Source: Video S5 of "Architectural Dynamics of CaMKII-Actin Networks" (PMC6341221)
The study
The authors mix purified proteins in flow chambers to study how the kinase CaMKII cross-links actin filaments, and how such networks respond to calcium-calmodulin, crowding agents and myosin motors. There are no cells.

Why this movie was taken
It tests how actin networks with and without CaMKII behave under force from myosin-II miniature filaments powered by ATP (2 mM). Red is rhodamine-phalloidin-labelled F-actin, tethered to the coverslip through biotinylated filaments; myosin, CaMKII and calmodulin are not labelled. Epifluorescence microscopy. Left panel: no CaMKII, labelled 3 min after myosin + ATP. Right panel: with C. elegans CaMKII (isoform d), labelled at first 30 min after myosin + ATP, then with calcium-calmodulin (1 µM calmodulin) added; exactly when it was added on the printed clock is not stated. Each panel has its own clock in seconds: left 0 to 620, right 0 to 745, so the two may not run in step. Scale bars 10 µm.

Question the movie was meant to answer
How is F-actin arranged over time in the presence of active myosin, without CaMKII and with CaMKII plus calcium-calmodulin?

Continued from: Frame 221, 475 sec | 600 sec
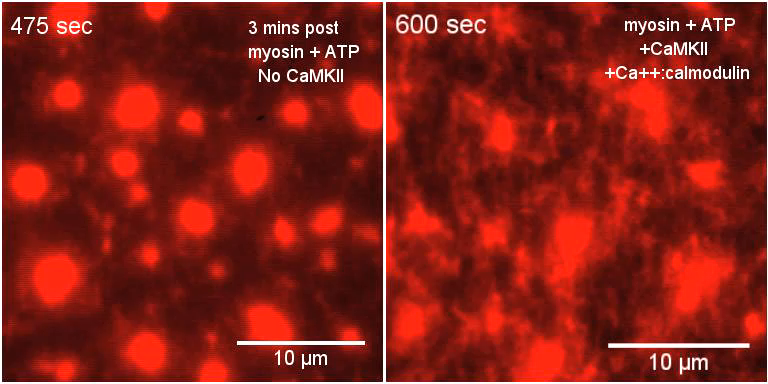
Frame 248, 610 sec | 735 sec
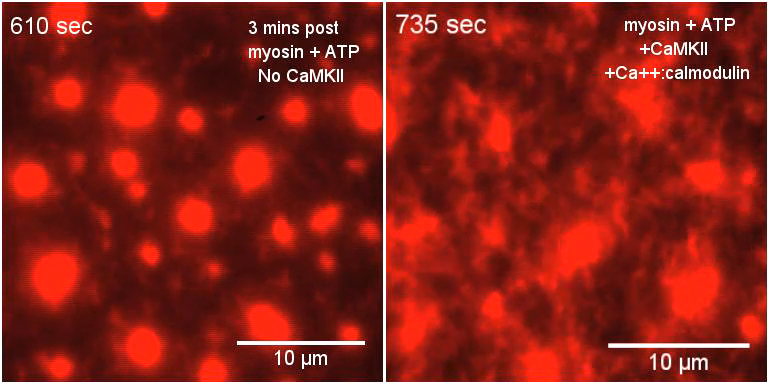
With calcium-calmodulin present, the CaMKII network nears the end of the recording only partly contracted, keeping gains at a few sites and losing them at others. The merged body on the right rounds up from a ragged block by about 690-710 s and stays roughly 4 µm wide, so its filaments probably repack under myosin tension without much net recruitment. The central core turns from a downward-tapering wedge into a slanted oval by 710-735 s, shifting less than about 1 µm.

On the left, the small spot stretches upright at 620-645 s, then compacts beside a clearer dark pore. The rounded patch and the triangle near it become diffuse again, so gathering there was reversible: links may have loosened, or filaments may have left focus. The mesh between foci now rearranges more slowly than in the first minute of this recording, though still faster than before calmodulin. Rebound CaMKII or motors holding on as ATP declines could stiffen it. Connected mesh still spans the field, consistent with calmodulin weakening CaMKII cross-links without removing every restraint, though tethers could also limit collapse.

Without CaMKII, the replayed clumps remain at their plateau.

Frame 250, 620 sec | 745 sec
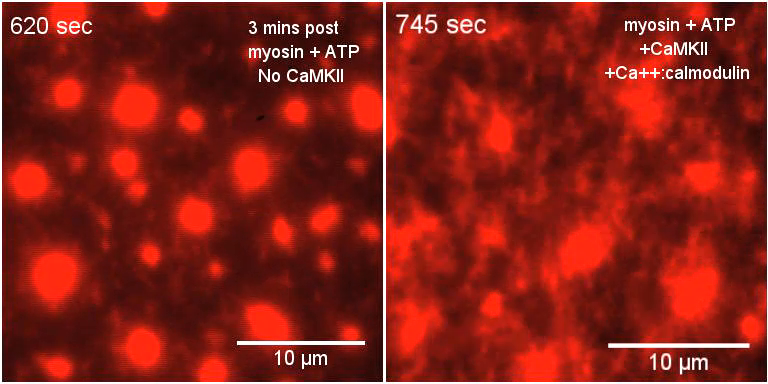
With calcium-calmodulin present, the CaMKII network ends still remodelling but not collapsed. Over these last 10 s the central core and the merged body on the right hold their places and approximate sizes, while the thin strands around them change every few seconds. The small spot on the left loses its upright extension and rounds up to about 1 µm, and the focus above the merged body becomes more ragged. Such small changes could come from myosin or from thermal motion of loose filaments.

Without CaMKII, the actin stays in its separate, compact clumps.

Taken together, motors gather poorly linked actin into isolated foci, the CaMKII mesh keeps its form, and calcium-calmodulin is followed by mobility and partial, often reversible gathering. That fits weakened cross-links yielding to myosin. The movie lacks a buffer-exchange control without calmodulin, however, so disturbance or refreshed ATP remains possible.

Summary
Myosin-II filaments use ATP to slide tethered actin, and how far they gather it depends on how the filaments are connected.

Without CaMKII, actin is already in ragged foci at 0 s, 3 min after myosin and ATP. These round up and absorb nearby actin by about 160-250 s; the largest takes in a satellite by 135 s and shifts more than 1 µm between 80 and 205 s. The large foci then stay separate and nearly fixed to 620 s, probably because tethers hold them and few filaments join neighbours.

With CaMKII, 30 min after myosin and ATP, a fine mesh keeps its bundles and pores from 0 to 250 s. CaMKII cross-links probably carry the load.

After calcium-calmodulin (restarted clock), the network is coarser and strands rearrange within seconds. A central core narrows by 200-235 s, but until about 350 s gains at some sites are offset by losses at others. From about 400 s, dense actin covers roughly a quarter more area. The core travels about 2 µm along a link at 445-520 s, and a large body forms on the right at about 545 s and rounds up by 690-710 s. Other sites gather and then loosen, and mesh still links the foci at 745 s. Calmodulin has probably weakened CaMKII's hold on actin, letting myosin gather filaments locally.

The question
Without CaMKII, active myosin leaves F-actin in isolated, compact foci (left, 0-620 s). With CaMKII, F-actin remains an extended mesh (right, 0-250 s). After calcium-calmodulin, it becomes a mobile, uneven network with dense foci (170, 355 and 745 s), partway toward the arrangement without CaMKII.

The movie shows these arrangements clearly but answers why they differ only partly. The chambers were filmed at different times after myosin addition, the caption hides the transition, and the calmodulin recording may show a new field, since nothing from the baseline can be recognised in it. Without a calmodulin-free buffer exchange, refreshed ATP or disturbance cannot be excluded. Myosin is unlabelled, so its activity in the stable mesh is unproven. The densest actin is clipped in the display, so packing inside foci cannot be read from brightness.

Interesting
1. After calmodulin, foci can loosen again: the upper-right oval frays by 585-600 s, whereas large foci without CaMKII persist. Residual CaMKII links may rebind and pull filaments back out. The contrast is fairly clear, its cause uncertain. Varying calmodulin while imaging labelled CaMKII would test this; confocal stacks would exclude focus changes.

2. Strand movement is fastest in the first minute, before net gathering from about 400 s, and then slows without returning to the baseline's stillness. Release may first make filaments floppy, with contraction following. In the study's calcium-calmodulin movie of the same isoform, described in terms of thermal motion rather than motors, strands become mobile without forming compact foci, which suggests that the foci here need myosin. I am moderately confident of the order, although the start of calmodulin exposure is unknown. Repeating it with blebbistatin or without ATP would separate thermal motion from motor pulling.

3. Without CaMKII, neighbouring large foci never fuse, yet after calmodulin one core moves about 2 µm toward actin it is linked to. Contraction may need an intermediate number of links: in other actomyosin gels it fails without a cross-linker and weakens when cortexillin-I is in excess (PMC3388086). Tethers or exhausted motors could also hold the foci apart. The observations are firm, the explanation tentative. Varying CaMKII and biotinylated filament density, and adding fresh ATP at the plateau, would distinguish these.

